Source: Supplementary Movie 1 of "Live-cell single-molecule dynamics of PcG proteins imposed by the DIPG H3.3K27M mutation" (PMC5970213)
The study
The authors label HaloTag fusion proteins sparsely in living cells and track single molecules to measure how Polycomb proteins bind chromatin and search for their sites, and whether a histone H3.3 mutation found in a childhood brainstem tumour changes this.

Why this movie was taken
It is one of the reference samples used to validate the tracking system. Wild-type mouse embryonic stem cells stably express histone H2A fused to HaloTag. A small fraction of the fusion is labelled with the dye JF549 (shown in green), aiming for about 5-20 labelled molecules per frame, so bright spots are meant to be single labelled molecules. Illumination is a thin inclined laser sheet (HILO); exposure is 30 ms. Single panel, 200 frames, no outline of cell or nucleus drawn. Scale bar 2 µm. The printed clock is malformed (last frame reads 39:30 ms); it fits 30 ms per frame with a wrapped counter, so about 6 s in all, but this is inferred.

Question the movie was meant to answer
How do individual H2A-HaloTag molecules behave over time in a living cell?

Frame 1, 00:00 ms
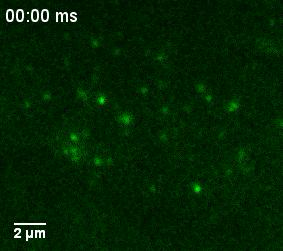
Mouse embryonic stem cells are carrying sparsely labelled histone H2A, a core part of the nucleosome. H2A pairs with H2B, and two H2A-H2B dimers sit with an H3-H4 tetramer inside about 147 base pairs of wrapped DNA. Other work shows that most H2A is held in chromatin for minutes to hours, while a small pool, newly made or evicted, moves with chaperones. HaloTag bonds covalently to JF549, so a signal should follow one protein until its dye bleaches or it leaves the thin light sheet. The movie therefore asks how stably bound molecules look, moving only as much as the chromatin fibre moves, as a benchmark for the more dynamic Polycomb proteins.

At the start, roughly twenty spots stand out from a low background, so only a tiny, scattered sample of the H2A is visible. The sharpest spots fit single molecules that stayed nearly still and in focus for 30 ms, as expected for nucleosomal H2A. The broader, dimmer ones could be out of focus or moving during the exposure, and the tight group is probably several molecules close together. The spots span about 15 µm, wider than a typical stem-cell nucleus, so more than one nucleus may be present. One frame cannot separate bound from free H2A; persistence in place will.

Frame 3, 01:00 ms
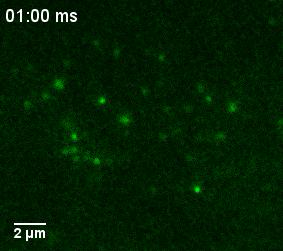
Most of the visible H2A is behaving as chromatin-bound. Over about 60 ms the sharpest molecules shift by no more than roughly 0.1 µm, close to the localisation error, whereas a protein diffusing at even 1 µm²/s would typically move about 0.5 µm. Wrapped into nucleosomes, these histones can probably travel only as far as the chromatin fibre jiggles. The broad central spot also holds its place, so it is more likely a bound molecule or cluster out of focus than a moving one. The tight group now resolves into separate spots, supporting several neighbouring molecules.

A minority behaves differently. A diffuse signal beside the bright upper-centre molecule fades within one frame and is then lost, and a new spot appears about 1.6 µm from it. The new spot could be free H2A slowing or entering the light sheet, or a dye returning from a dark state. Two frames cannot link the two or prove that the new molecule has bound.

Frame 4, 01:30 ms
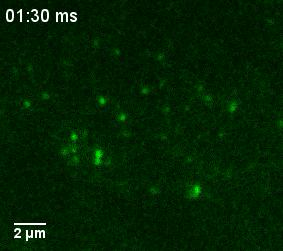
Most of the visible H2A still behaves as nucleosomal: the sharp molecules at the upper centre, above the left-hand group and on the right stay within about 0.1 µm through another 30 ms.

Around this bound majority, the visible set changes. The bright, broad molecule at the upper left vanishes between frames, by bleaching, blinking or leaving the light sheet. A second signal appears about 0.5 µm from the molecule beside the left-hand group, while that molecule stays put. It is probably a separate H2A that diffused in, perhaps from the faint haze nearby, or a dye that recovered. The lower-right molecule similarly gains a shoulder, so a neighbour may overlap it.

The broad central signal sharpens and shifts about 0.2 µm, weakening my earlier reading of one stationary, out-of-focus source; two overlapping molecules losing one, or a mobile molecule slowing, would also fit. Whether the newcomers are bound depends on whether they persist.

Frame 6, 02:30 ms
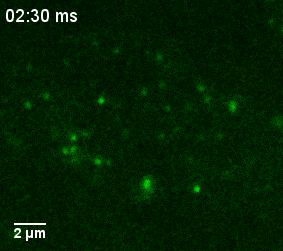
The H2A population now separates more clearly into a stable and a mobile class. The sharp molecules at the upper centre, on the right, at the lower right and beside the left-hand group stay within about 0.1 µm for a further 60 ms, as expected of nucleosomal H2A.

The newcomers behave differently. The signal beside the left-hand group and the lower-right shoulder both vanish within 30 ms, leaving their resident neighbours in place, so neither shows stable binding. The central signal also disappears abruptly, and its bleaching, blinking or departure cannot be told apart.

Lower in the field, a smear appears about 0.7 µm from a faint molecule that has kept its site since the start, then gives way to a bright, broad spot about 0.7 µm further on. If smear and spot are one molecule, it moves at a few µm²/s, plausible for free, perhaps chaperone-carried H2A-H2B blurred by its own motion. However, its total brightness exceeds that of the sharp molecules, so it could hold several dyes, or successive molecules may be crossing the light sheet.

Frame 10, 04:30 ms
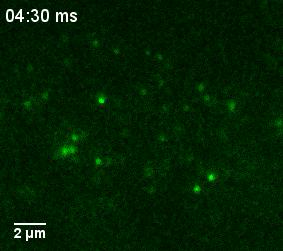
The bound H2A stays put while mobile copies move past it. The sharp molecules at the upper centre, lower right and beside the left-hand group stay within about 0.1 µm for another 120 ms. Many dimmer ones across the upper field also hold their places, so dim signals there are probably bound H2A slightly out of focus.

Near the lower-right resident, a broad signal appears, overlaps it, becomes a blur farther away, then returns as a sharp spot about 1.1 µm off. If this is one molecule, its steps of roughly 0.7-1.5 µm imply around 10 µm²/s, plausible for unincorporated H2A. Its final sharpness could mean it has slowed, but one frame cannot show binding; several molecules could also produce the sequence. The bright lower molecule takes shorter steps of about 0.4 µm, then is lost.

A faint signal recurs at one site about 0.7 µm from the molecule beside the left-hand group, as a dim, flickering bound H2A would. It lies apart from the brief visitor that flared about 0.5 µm from the same molecule, which has not come back.

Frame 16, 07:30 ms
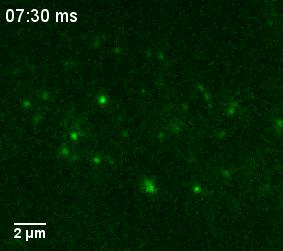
The bound H2A keeps its place for another 180 ms, while most of the turnover comes from brief visitors. The sharp residents at the upper centre, lower right and beside the left-hand group still move only about 0.1 µm. The faint companion of that last molecule also recurs close to its earlier position, which favours a dim bound H2A.

The newcomer near the lower-right resident holds still for at least one more frame, then vanishes from its site, and a blur appears about 0.9 µm away, against the resident, before fading. If these are one molecule, it paused for tens of milliseconds and left, perhaps after transient chromatin contact rather than nucleosome incorporation. Bleaching plus a second mobile molecule would also fit.

The left-hand group dims within one or two frames but keeps weaker spots, so it probably lost one or more dyes. Broad blurs flicker through the centre, as expected of free H2A. Finally, a bright, broad signal flares over a persistent faint spot lower down; multiple dyes or a mobile arrival are possible.

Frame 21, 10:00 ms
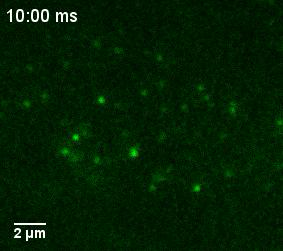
The mobile H2A now separates cleanly from the bound copies. The lower flare resolves: a bright molecule moves off by about 0.4 µm, then is lost, while the faint spot beneath stays in place for the full 150 ms. This favours a mobile arrival passing over a dim, bound H2A. Afterwards, blurs appear 1-1.5 µm apart between most frames, ending in a bright, compact spot at centre-left. If they are one molecule, it diffuses at roughly 10-15 µm²/s, with one near-pause; a second blur appears during that pause, so several free H2A copies are at least as likely.

The sharp molecule at the top of the left-hand group gains a neighbour about 0.5 µm away. It holds still for three frames, then vanishes within 30 ms while its partner remains, fitting transient binding or a dye blinking or bleaching.

The sharp molecules at the upper centre and lower right, and many dim upper ones, still shift only about 0.1 µm, consistent with nucleosomal H2A.

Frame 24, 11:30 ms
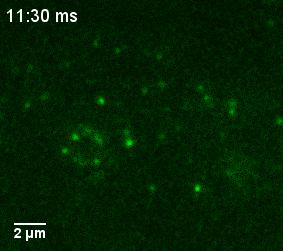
The compact bright H2A signal at centre-left now looks as if it is slowing. It shifts about 0.3 µm, then about 0.7 µm, then under 0.1 µm over the final 30 ms. If it is one molecule, this would fit a mobile H2A encountering chromatin, but a single still step cannot show incorporation, and one molecule replacing another at the larger step would look the same. It stops about 0.7 µm from a faint signal that has held its place throughout, probably a dim, bound H2A.

Among the left-hand residents, haze shifts from frame to frame and ends in arcs bordering a darker interior. Mobile H2A blurred by its motion or a defocused molecule could produce this; an excluding structure such as a nucleolus is only a guess. A broad patch appearing at the lower right is equally ambiguous.

The sharp residents and the faint lower molecule stay within about 0.1 µm, as expected of nucleosomal H2A. The elongated right-hand signal resolves into two neighbours about 0.5 µm apart.

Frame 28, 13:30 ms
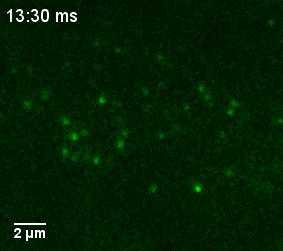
The bright H2A at centre-left, which seemed to be slowing, stays nearly still for about 120 ms in total. Its steps are only about 0.1 µm, though it drifts roughly 0.2 µm before shifting about 0.4 µm and dimming in the last 30 ms. If this is one molecule, it was probably held transiently by chromatin and then partly released, since stable nucleosomal H2A would be expected to keep its place. Loss of one molecule and arrival of a dimmer one would look the same. Its faint neighbour does not follow, which argues against the whole chromatin domain or cell shifting.

The arcs among the left-hand residents break up within 30 ms, weakening the nucleolus idea and favouring blurred, mobile H2A. The lower-right haze also clears at once, leaving a dim, stationary spot, probably bound H2A. A new signal appears about 1.1 µm from a left-hand resident, too late to classify. The sharp residents remain fixed.

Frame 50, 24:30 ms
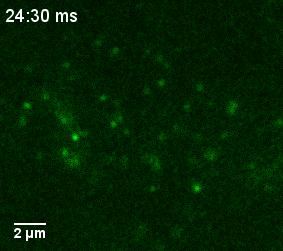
A mobile H2A now appears to be captured at the centre. The centre-left copy can be followed almost frame by frame: it lingers within about 0.4 µm for some 270 ms while dimming, makes several steps of 0.4-0.5 µm per 30 ms, then settles about 1.5 µm from its first pause and stays within about 0.2 µm for the last 180 ms. Its average of about 0.6 µm²/s is far below free H2A, as expected of repeated chromatin contacts followed by a firmer hold. It brightens where it overlaps a dim neighbour, so one molecule replacing another there cannot be excluded.

Nucleosomal H2A otherwise holds its place over about 660 ms: the lower-right, upper-centre and left-hand residents end within 0.1-0.2 µm of where they began. The upper-centre copy weakens, then partly recovers without moving, which fits a slow change of focus.

Two residents end. One at the lower edge of the left-hand group, in place for about 1.2 s, and one of a close pair at the upper right, in place for about 1 s, each fall to background within a frame or two; bleaching is likelier than nucleosome eviction. The earlier newcomer beside the left-hand group is gone within 120 ms. Broad blurs, including a streak beside the left-hand residents, suggest mobile H2A still crosses the sheet.

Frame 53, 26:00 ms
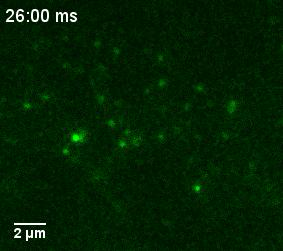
Nucleosomal H2A still keeps its place: the lower-right, left-hand and right-hand residents move less than about 0.1 µm in 90 ms. The upper-centre resident loses nearly half its signal in the last 30 ms without moving, and a dimmer copy above the centre halves for one frame and recovers at the same site, so a bound histone's signal can drop without it detaching, probably through dye blinking or a brief shift in focus. The H2A that settled at the centre drifts only about 0.2 µm while its dim neighbour fades. A faint molecule low in the field, in place for about 1.5 s, falls to background within two frames, more likely by bleaching than by eviction.

Mobile H2A turns over around them. The earlier streak vanishes within 30 ms, and a streak about 2 µm long crosses the lower field for one frame, as expected of fast, unincorporated H2A, though several molecules could overlap. A bright, broad arrival sits 0.6 µm from the left-hand resident, then overlaps it near the flickering companion's site; a brief chromatin contact or that companion brightening could explain this. A sharp central newcomer appears only in the last frame, too late to classify.

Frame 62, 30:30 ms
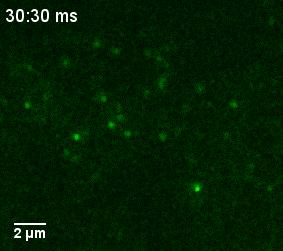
The bright H2A that overlapped the left-hand resident behaves as a visitor. It resolves about 0.7 µm away, sits about 0.5 µm away 30 ms later, then is lost within the next 30 ms. If it is one molecule, it was briefly held near chromatin without becoming stably bound; departure and bleaching look alike. The dim companion remains faintly visible afterwards near its old site, so a separate bound H2A is likelier than that companion simply brightening. The sharp central newcomer is gone by 60 ms, and broad, mobile-looking blurs come and go lower down.

The bound set otherwise holds over 270 ms. Two dim central molecules keep their places about 0.6 µm apart, so the earlier fading could have been blinking or defocus. The right-hand pair loses its lower member. The molecule below the left-hand resident dims sharply in the last 30 ms after holding still, as expected of a dye or focus change. Faint signals recur in an arc at the upper centre, perhaps several defocused bound histones.

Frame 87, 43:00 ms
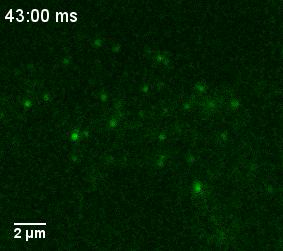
Nucleosomal H2A again dominates: over about 750 ms the lower-right, left-hand, right-hand and upper molecules end within roughly 0.1 µm of where they began. The lower-right resident has now held for about 2.6 s on the inferred clock, as expected of a histone locked into chromatin. The H2A that settled at the centre has kept its site for about 1.3 s, so, if it is the mobile arrival, it is now held stably rather than touching chromatin briefly.

Several dim signals also prove to be tethered. The left-hand resident's companion keeps recurring about 0.6 µm away, and another, beside the far-left resident, recurs and finally sharpens, fitting a bound copy returning to focus. A faint molecule below the left-hand resident stays put, but it is a separate copy; the brighter one about 0.75 µm from it falls to background in a single frame and does not return, as expected of bleaching.

Other contacts end. Left of the central molecules, a faint signal lasts about 300 ms, then is lost, and a copy near the lower right holds still for about 120 ms before vanishing; unbinding and bleaching look alike. A dim resident beside the central pair drops out in one step at about 2.2 s. Broad blurs keep changing place around the lower field, consistent with free H2A. A faint elongated signal below the centre appears too late to classify.

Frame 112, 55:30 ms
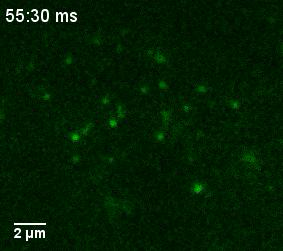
Bound H2A still dominates, but one copy shows intermediate behaviour. It appears about 1.4 µm from the left-hand resident, holds for about 120 ms, hops roughly 0.4 µm within 30 ms, then creeps another 0.4 µm over some 400 ms in steps hardly above the localisation error. Its net travel is about 0.9 µm in 600 ms, mostly past the resident rather than toward it, since the gap only narrows to about 1.1 µm. It is visible in nearly every frame, so one molecule is likelier than successive ones. It moves too little for free H2A, yet farther than the residents, and is probably switching between neighbouring chromatin contacts or riding an unusually mobile piece of chromatin. By the end it has dimmed, and it and the resident's faint companion, about 0.4 µm apart, merge into a streak.

A molecule above the centre sharpens from a faint signal and stays within about 0.1 µm for at least 500 ms, fitting a bound copy returning to focus. The far-left resident falls to background in one frame while its companion remains, so bleaching is likelier than eviction. Two bright signals low in the centre vanish within 120 ms, as does the faint one I left unclassified. The lower-right resident has now held for about 3.3 s.

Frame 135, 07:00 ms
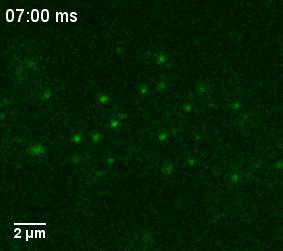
One of the longest-lived chromatin-bound H2A copies drops out: the lower-right resident holds its site at full brightness until about 3.8 s on the inferred clock, shows half its signal in one frame, then only background. With no drift or gradual dimming beforehand, bleaching partway through an exposure is likelier than defocus. Nucleosome eviction is also less likely, since H2A usually stays bound far longer, so this signal's lifetime probably measures the dye rather than the histone. The other residents stay within about 0.15 µm, and a faint molecule below the centre sharpens in place.

The streak beside the left-hand resident resolves into two copies. The resident's companion, in place since the start, is lost at about 3.7 s, and the intermediate copy remains as a compact signal. That copy then shifts about 0.35 µm in 120 ms and 0.7 µm in the next 120 ms, in steps of up to 0.3 µm per frame, and ends within about 0.2 µm of where it first sat. It therefore behaves as one molecule returning to an earlier site, held loosely by chromatin rather than set free. Toward the lower left, signals appear and dissolve, fitting free H2A. Several newcomers in the last frame cannot yet be classified.

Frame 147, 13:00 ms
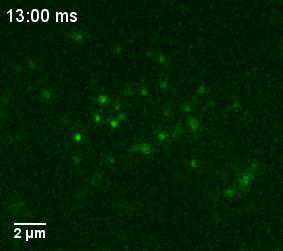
The intermediate H2A shuttles between two neighbouring sites. It steps back about 0.4 µm and then 0.3 µm in successive frames, dim but visible between them, to the place it occupied just before its last excursion. It holds there for about 100 ms, brightens, then creeps another 0.4 µm or so over about 200 ms. The unbroken path makes one loosely held molecule, exchanging between chromatin contacts or riding a mobile chromatin segment, likelier than loss and replacement by a separate copy.

Bound H2A continues to mark stable chromatin through this roughly 360 ms: the far-left, left-hand, central and upper residents end within about 0.1-0.2 µm of their starting sites. The central one dims, then recovers in place, as a bound copy would with a flickering dye or small focus shift. A broad signal appears at the top within one frame and keeps its site for about 270 ms, so it is probably a bound H2A slightly out of focus, either just captured or with a dye that has just recovered.

Several of the unclassified newcomers vanish within 60 ms. Below the centre, blurs roughly 0.6-2 µm apart in successive frames suggest free H2A at around 10 µm²/s, if linked. The final elongated lower-right signal could be one fast molecule or several.

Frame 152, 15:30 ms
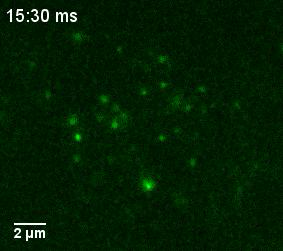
Free H2A is most visible low in the field, where dye-bearing copies cross chromatin that otherwise stays put. A sharp signal there becomes a broad one about 1.1 µm away 30 ms later, then only a faint haze roughly 1 µm further on. If these are one molecule, it diffuses at around 8-9 µm²/s. The bright, broad signal that ends the interval lies about 3 µm from that path's second position, too far to be a likely single step, so it is probably a separate arrival, perhaps carrying several dyes. The elongated lower-right signal breaks up within 30 ms and is lost, as mobile H2A would be.

The left-hand, central, far-left and top residents move only about 0.1-0.2 µm over 150 ms. Between the left-hand and central residents, one copy holds its site but dims over the last 60 ms. A bright signal then appears about 1.7 µm away. Because a faint remnant persists at the old site, dye or focus change in a bound H2A is likelier than release, and the newcomer cannot yet be classified.

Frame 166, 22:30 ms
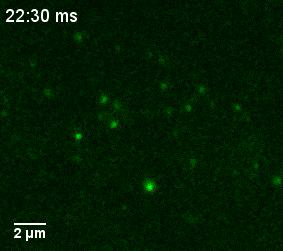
The bright H2A-HaloTag signal that arrived low in the field behaves as tethered: it stays within about 0.1-0.2 µm over roughly 420 ms, when free H2A at several µm²/s would wander a few micrometres. It is broader than the sharp residents and carries about 1.6 times the total signal of the brightest earlier ones, so it may hold two or more dyes; a chromatin-held cluster or an immobile aggregate is as likely as one nucleosomal histone.

Short-lived blurs about 1 µm from it, then a streak nearly 2 µm long, come and go, probably free H2A passing by. The bright newcomer above the left-hand resident is lost within 60 ms, while the faint remnant 1.7 µm from it remains, supporting a separate bound copy.

Two of the longest-held residents end. One just right of the centre and one above it have both kept their sites since the movie began, and each falls to background in a single frame, at about 4.7 s and 4.9 s. Such sudden ends, with neighbours still in place, fit bleaching better than defocus or release. A right-edge arrival is too recent to classify.

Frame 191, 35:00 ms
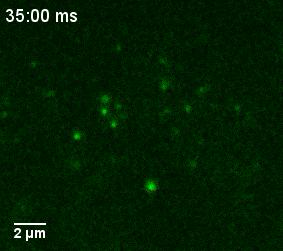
Chromatin-bound H2A keeps dominating over about 750 ms: the left-hand, upper and right-hand residents end within roughly 0.1-0.2 µm of their starting sites. The bright, broad H2A signal low in the field has now stayed within about 0.1 µm for some 1.2 s, which rules out free diffusion but still cannot separate a multi-dye chromatin cluster from an aggregate.

In the left-hand group, the copy that had dimmed to a faint remnant gives way to a clearly brighter signal about 0.3 µm away, roughly 0.8 µm from its upper neighbour, which then stays within about 0.2 µm for 390 ms. The old site darkens as the new one lights up, so one bound copy shifting and returning to focus is likelier than a fresh capture. A bright visitor did touch almost the same spot for one frame some 330 ms earlier.

The top resident falls to background within a frame or two after about 1.1 s in place, as does a faint molecule below the left-hand resident that had held since the start; bleaching is likelier than eviction. The right-edge arrival lasts a single frame, and a signal 1.6 µm away 120 ms later is too loosely linked to give a speed. A bright copy right of the lower-centre resident is gone within 120 ms, showing no stable binding.

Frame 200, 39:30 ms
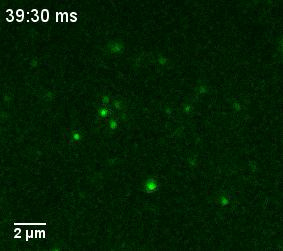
Chromatin keeps most of the visible H2A in place through this last 270 ms: the left-hand residents and the dimmer right-hand ones end within about 0.1 µm of their starting sites. The middle member of the left-hand group dims for about 60 ms, then returns brighter than before in place, which fits a flickering dye or focus shift on a bound histone. The bright signal low in the field has now held for about 1.5 s, still either a cluster or an aggregate.

A copy above the centre, in place since the movie began, weakens over about 150 ms without moving and then falls to background in one frame at about 5.9 s, so a focus change followed by bleaching is likelier than eviction. At the lower right, a newcomer holds within about 0.1 µm for the final 90 ms and brightens. A blur about 0.8 µm away 120 ms before it, and a weaker signal about 0.3 µm away 30 ms before it, could be the same H2A slowing as chromatin caught it, but a bound copy coming into focus fits too, and the movie ends before its persistence can be tested. A lower-left blur lasts one frame, as free H2A might.

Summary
Histone H2A is mostly locked into nucleosomes, so labelled copies should move only as far as chromatin lets them, while a small unincorporated pool diffuses. At the start (00:00), roughly twenty clear signals sample this population. Over about 6 s of inferred time, many copies, including the left-hand, upper and right-hand residents, stay near their starting sites, shifting about 0.1-0.3 µm in all. Brief blurs and streaks, probably free H2A, appear around them (clearest at 02:30-10:00 and near 26:00). One mobile signal slows between 10:00 and 21:30, settles at the centre and stays to the end. Another shuttles between neighbouring sites from 45:00 to 14:30 after the clock wraps. Bound signals also flicker and recover in place. When residents are lost, most fall to background within a frame or two, as bleaching dyes do; the lower-right one ends this way at about 3.8 s. A bright, broad signal then holds low in the field for the final 1.5 s.

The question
The movie answers it partly. It shows clearly that most visible H2A is effectively immobile, as expected for chromatin-bound histone: of about 37 signals that can be followed from the start, 28 last at least 1.5 s, 18 last 3.8 s and at least 11 last throughout. The companion movie of HaloTag carrying only a nuclear localisation signal supports this: after 300 ms a signal is again found within 0.25 µm in 5% of cases there, against 74% here. Mobile H2A is shown less clearly, because linking blurs 1 µm or more apart is uncertain and residual free or nonspecifically held dye could contribute. The movie does not show how long H2A stays bound: in other cells most core histones exchange over hours [PMC12724232], whereas these dyes fail within seconds. Without nuclear outlines, and with motion-blurred free copies easily missed, the bound majority and the diffusion rates remain estimates.

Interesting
1. A mobile signal appears to be captured: moving at about 0.6 µm²/s while it slows, it stops at 21:30 and then stays within about 0.1-0.2 µm for 4.7 s. This could be incorporation, another stable hold, or a switch to a second molecule where it overlaps a dim neighbour. Confidence is moderate. Sparser labelling and an H2A mutant that cannot incorporate would test it.

2. One signal hops about 0.4 µm, creeps, returns near its first site and goes back, all in about 1.8 s. It could be H2A exchanging between chromatin contacts or a mobile chromatin segment. I am fairly sure it is one molecule, not of the cause. A DNA marker and faster imaging would help.

3. The bright late signal lies within about 0.2 µm of a faint resident lost near 25:30 and of the 07:30 flare. This could be an H2A-rich focus, repeated capture, an aggregate or coincidence. Counting bleaching steps and volumetric imaging would help.

4. Left-hand and right-hand residents each drift about 0.2 µm, gradually and roughly at right angles to each other. A stage shift would move all alike, so rotation or deformation of the nucleus, or two nuclei moving separately, fits better. Coherent chromatin motion over micrometres is known elsewhere [PMC9225503]. Fiducial beads and dense chromatin labelling would separate these.

